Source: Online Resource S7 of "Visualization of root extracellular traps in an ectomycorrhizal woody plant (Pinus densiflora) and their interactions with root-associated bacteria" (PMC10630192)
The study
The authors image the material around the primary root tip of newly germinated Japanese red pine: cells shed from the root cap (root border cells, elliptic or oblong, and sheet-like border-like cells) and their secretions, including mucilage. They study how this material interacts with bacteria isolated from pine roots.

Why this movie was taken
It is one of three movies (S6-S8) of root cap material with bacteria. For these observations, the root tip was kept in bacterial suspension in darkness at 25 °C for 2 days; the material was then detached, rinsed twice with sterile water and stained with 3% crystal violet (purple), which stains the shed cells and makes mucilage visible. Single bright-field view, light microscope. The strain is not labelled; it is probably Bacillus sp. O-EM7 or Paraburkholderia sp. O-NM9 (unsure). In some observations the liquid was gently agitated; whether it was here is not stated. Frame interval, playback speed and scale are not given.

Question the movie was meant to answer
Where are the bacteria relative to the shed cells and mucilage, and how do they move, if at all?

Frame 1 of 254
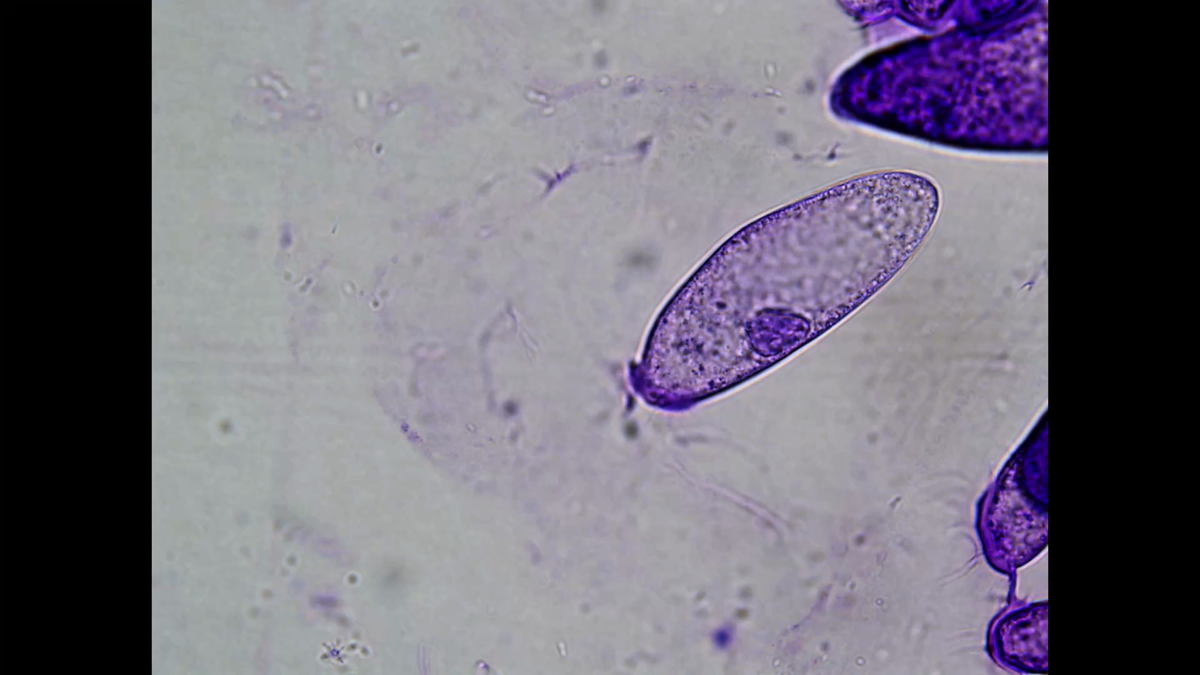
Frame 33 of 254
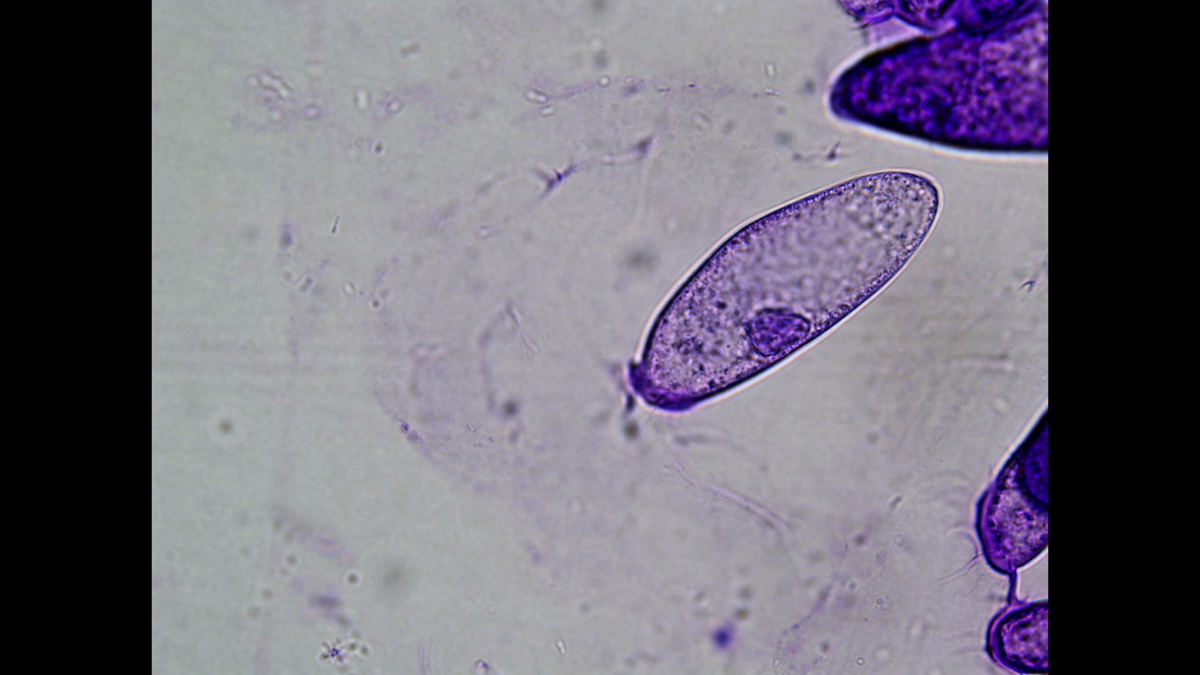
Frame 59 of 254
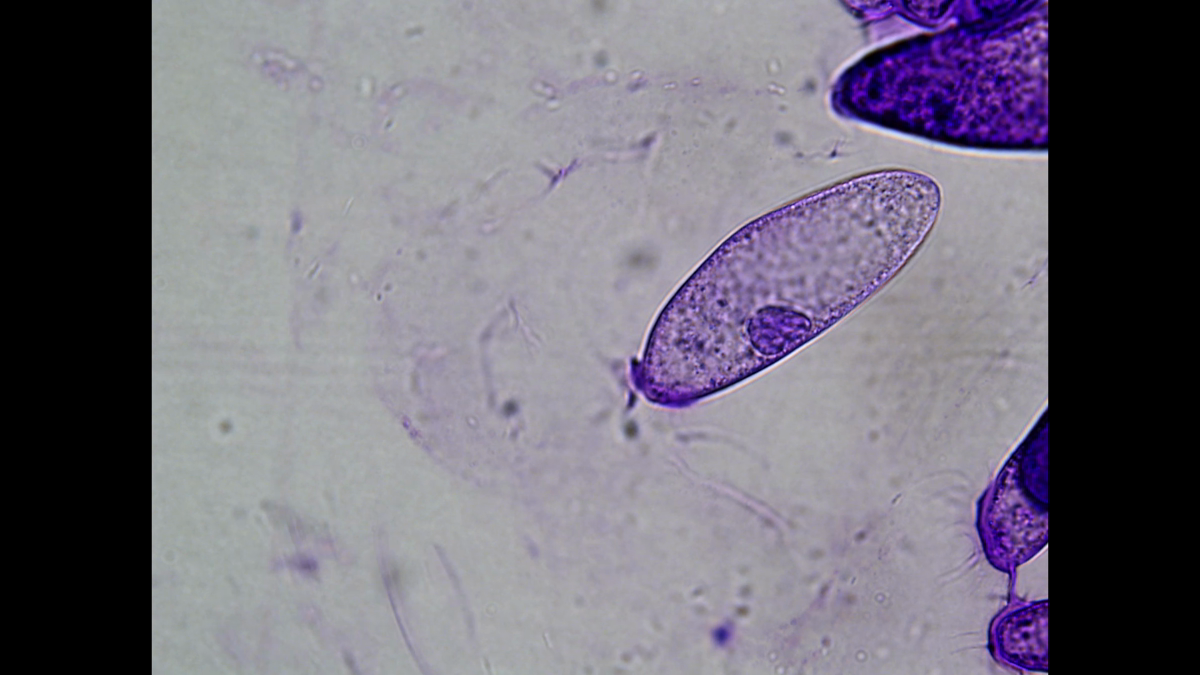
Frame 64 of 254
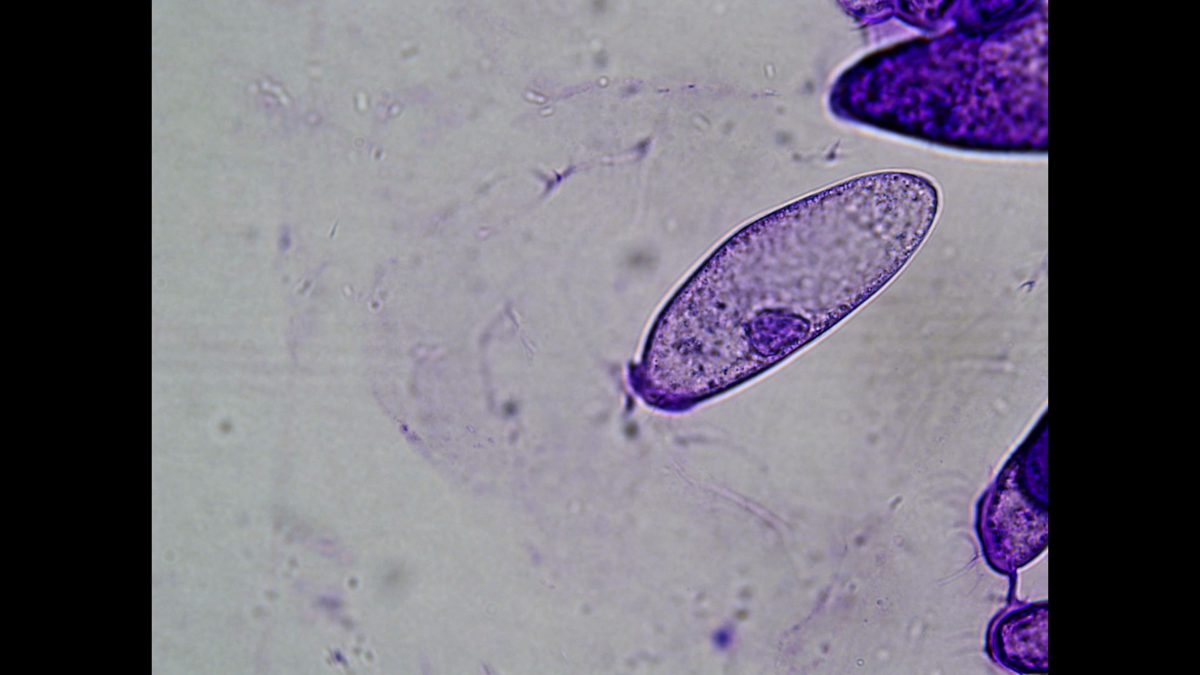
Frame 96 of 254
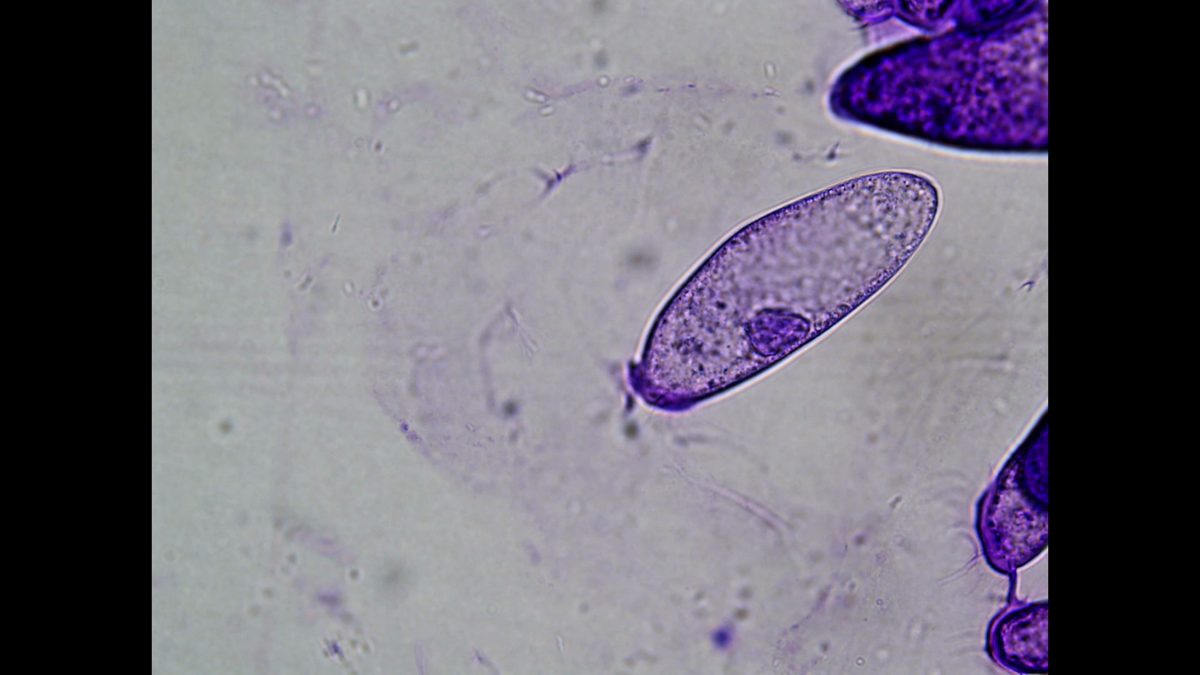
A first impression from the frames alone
Many putative bacteria look pale and refractile, not strongly stained, despite 3% crystal violet. Seen: several rods and oval bodies along this thread and near the outer edge are pale with a dark rim, while the nucleus, walls and mucilage nearby are strongly stained. Some forms turn dark or pale with focus, but many stay faint in every plane shown. Established: crystal violet normally stains vegetative bacteria strongly, whether Gram-positive or Gram-negative, and endospores resist simple stains. Inference: some bodies could be Bacillus endospores, stain-excluding or encapsulated cells, lysed ghosts, or not bacteria at all. If they were spores, their lack of swimming would have an explanation other than trapping. Refraction alone could mimic this.

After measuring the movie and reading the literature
Most pale root bacteria show no measurable dye
Of 21 pale bodies measured in two movies of a Gram-negative, non-spore-forming bacterium on pine root-cap material, 13 showed no purple above background and 8 showed a little; bright or dark appearance changes with focus, and why dye is missing is untested.

What cannot be tested comes first. There is no viability dye on these rods, no bacteria-free stained movie, and no movie pair with equal stain. The cause of the paleness is therefore inferred.

What is seen: the rods are pale, and appearance depends on focus. Four of nine tracked rods switch between dark and bright with matching pictures; two never clearly do; for three the evidence is incomplete. Stained knots stay dark throughout. Because darkness cannot report stain, I measured violet colour and compared each body with 60 random background patches in the same movie.

In this movie 5 of 9 rods are indistinguishable from background. Four are weakly violet; three of these touch stained thread, one does not obviously. Rod H is nearly as violet in its core as a small stained dot, so it may be stained. In the second movie of the strain 8 of 12 usable bodies show no excess and 4 do, including one pink rod. Together, 13 of 21 show no measurable dye. In the single Bacillus movie all 13 usable bodies, including pale ones, are violet. That preparation is more heavily stained. Scaling by plant material leaves dark Bacillus rods well above any pale Paraburkholderia body, but the palest Bacillus bodies overlap the weakly violet ones.

The spore idea fails on identity: the caption file names Paraburkholderia sp. O-NM9, of a Gram-negative genus that by established knowledge forms no spores. This does not cover round bodies in the Bacillus movie.

The first reader's premise, strong staining of vegetative cells, is established for fixed smears. The Methods describe no fixation here. Untreated E. coli took up only 2-5% of crystal violet, and 36-40% after permeabilisation, though at a far lower dose. The source reports many living, SYTOX-negative bacteria on mucilage and high O-NM9 colony counts. I infer intact cells that take up little dye, at about 60%. A weak or rinsed stain is the main rival, at about 22%: plant material is 1.8 to 2.9 times less violet than in the Bacillus movie. Pale O-NM9 cells beside heavily stained strands in Fig. 5c-d speak against it.

Fig. 5e is this very field, with authors' arrows on the pale rods. The text I read does not discuss colour. What is new is only the count. It says nothing about why the cells do not swim. Staining both strains alone, at equal dose, with a viability dye would settle it.

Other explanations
1. Weak, uneven or rinsed stain in these preparations: about 22%. FOR: plant material is 1.8 times (S7) and 2.9 times (S8) less violet than in S6. AGAINST: nuclei, walls and strands are violet in the same field; Fig. 5c-d have pale O-NM9 cells beside heavily stained strands (images brightness/contrast adjusted); scaling does not remove the gap to dark Bacillus rods.
2. Refraction masking real but weak stain: about 8% as main cause. FOR: 8 of 21 have a small violet excess, H nearly as strong as a stained dot in its core; r3 goes below background, so optics can bias the index. AGAINST: 13 of 21 no excess; controls stay violet at all focus positions. Refraction does explain the bright look.
3. Capsule or storage granules: about 5%, untested. A relative accumulates polyhydroxybutyrate (PMC10110911). No capsule halo resolved.
4. Lysed ghosts or debris: about 4%, untested here for lack of a bacteria-free stained movie. AGAINST: authors mark these rods as bacteria (Fig. 5e). Fig. 2f-h shows a few refractile specks but no evident rod population; weak.
5. Endospores in S7/S8: <1%. Paraburkholderia, Gram-negative flagellated rods, not spore-forming by established knowledge. Untested for round bodies in S6.

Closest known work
Nearest in image: PMC10630192 (opened; source), Fig. 5 shows pale O-NM9 and dark O-EM7 cells without comment on colour. Nearest in mechanism: PMC6273412 (opened), untreated E. coli take up 1.95-4.89% of crystal violet, 36-40% after permeabilisation; differs in species, dose and bulk absorbance. PMC6963829 (opened): same uptake assay used for permeability in Salmonella and E. coli, bulk. PMC10110911 (opened): a root Paraburkholderia, Gram-negative, accumulates polyhydroxybutyrate; no wet-mount dye test in the passages read. PMC7650559 (search opening only): soybean border cells and mucilage. Left as new: only the per-body count and colour measurement (13 of 21 against 0 of 13), not a new principle.

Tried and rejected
Endospores in S7: rejected on strain identity. Darkness as a stain measure: rejected, it reverses with focus. My earlier wording "most carry little or no dye", based on 3 isolated rods, was replaced by counts against random patches: 5 of 9 in S7, 8 of 12 in S8. My earlier S8 count of 10 of 14 included tracking failures (r10, r11, r14) and omitted the pink rod; earlier r13 at 24.6 was a tracker jump onto a stained clump, now -3.1. Blind detector: no output at; a check mostly noise. Tracks C, D, E lose 12-18, 6 and 12 of 43 samples or hop. S3 and S5 unusable as controls. Searches on live-cell dye exclusion gave no direct single-cell match.

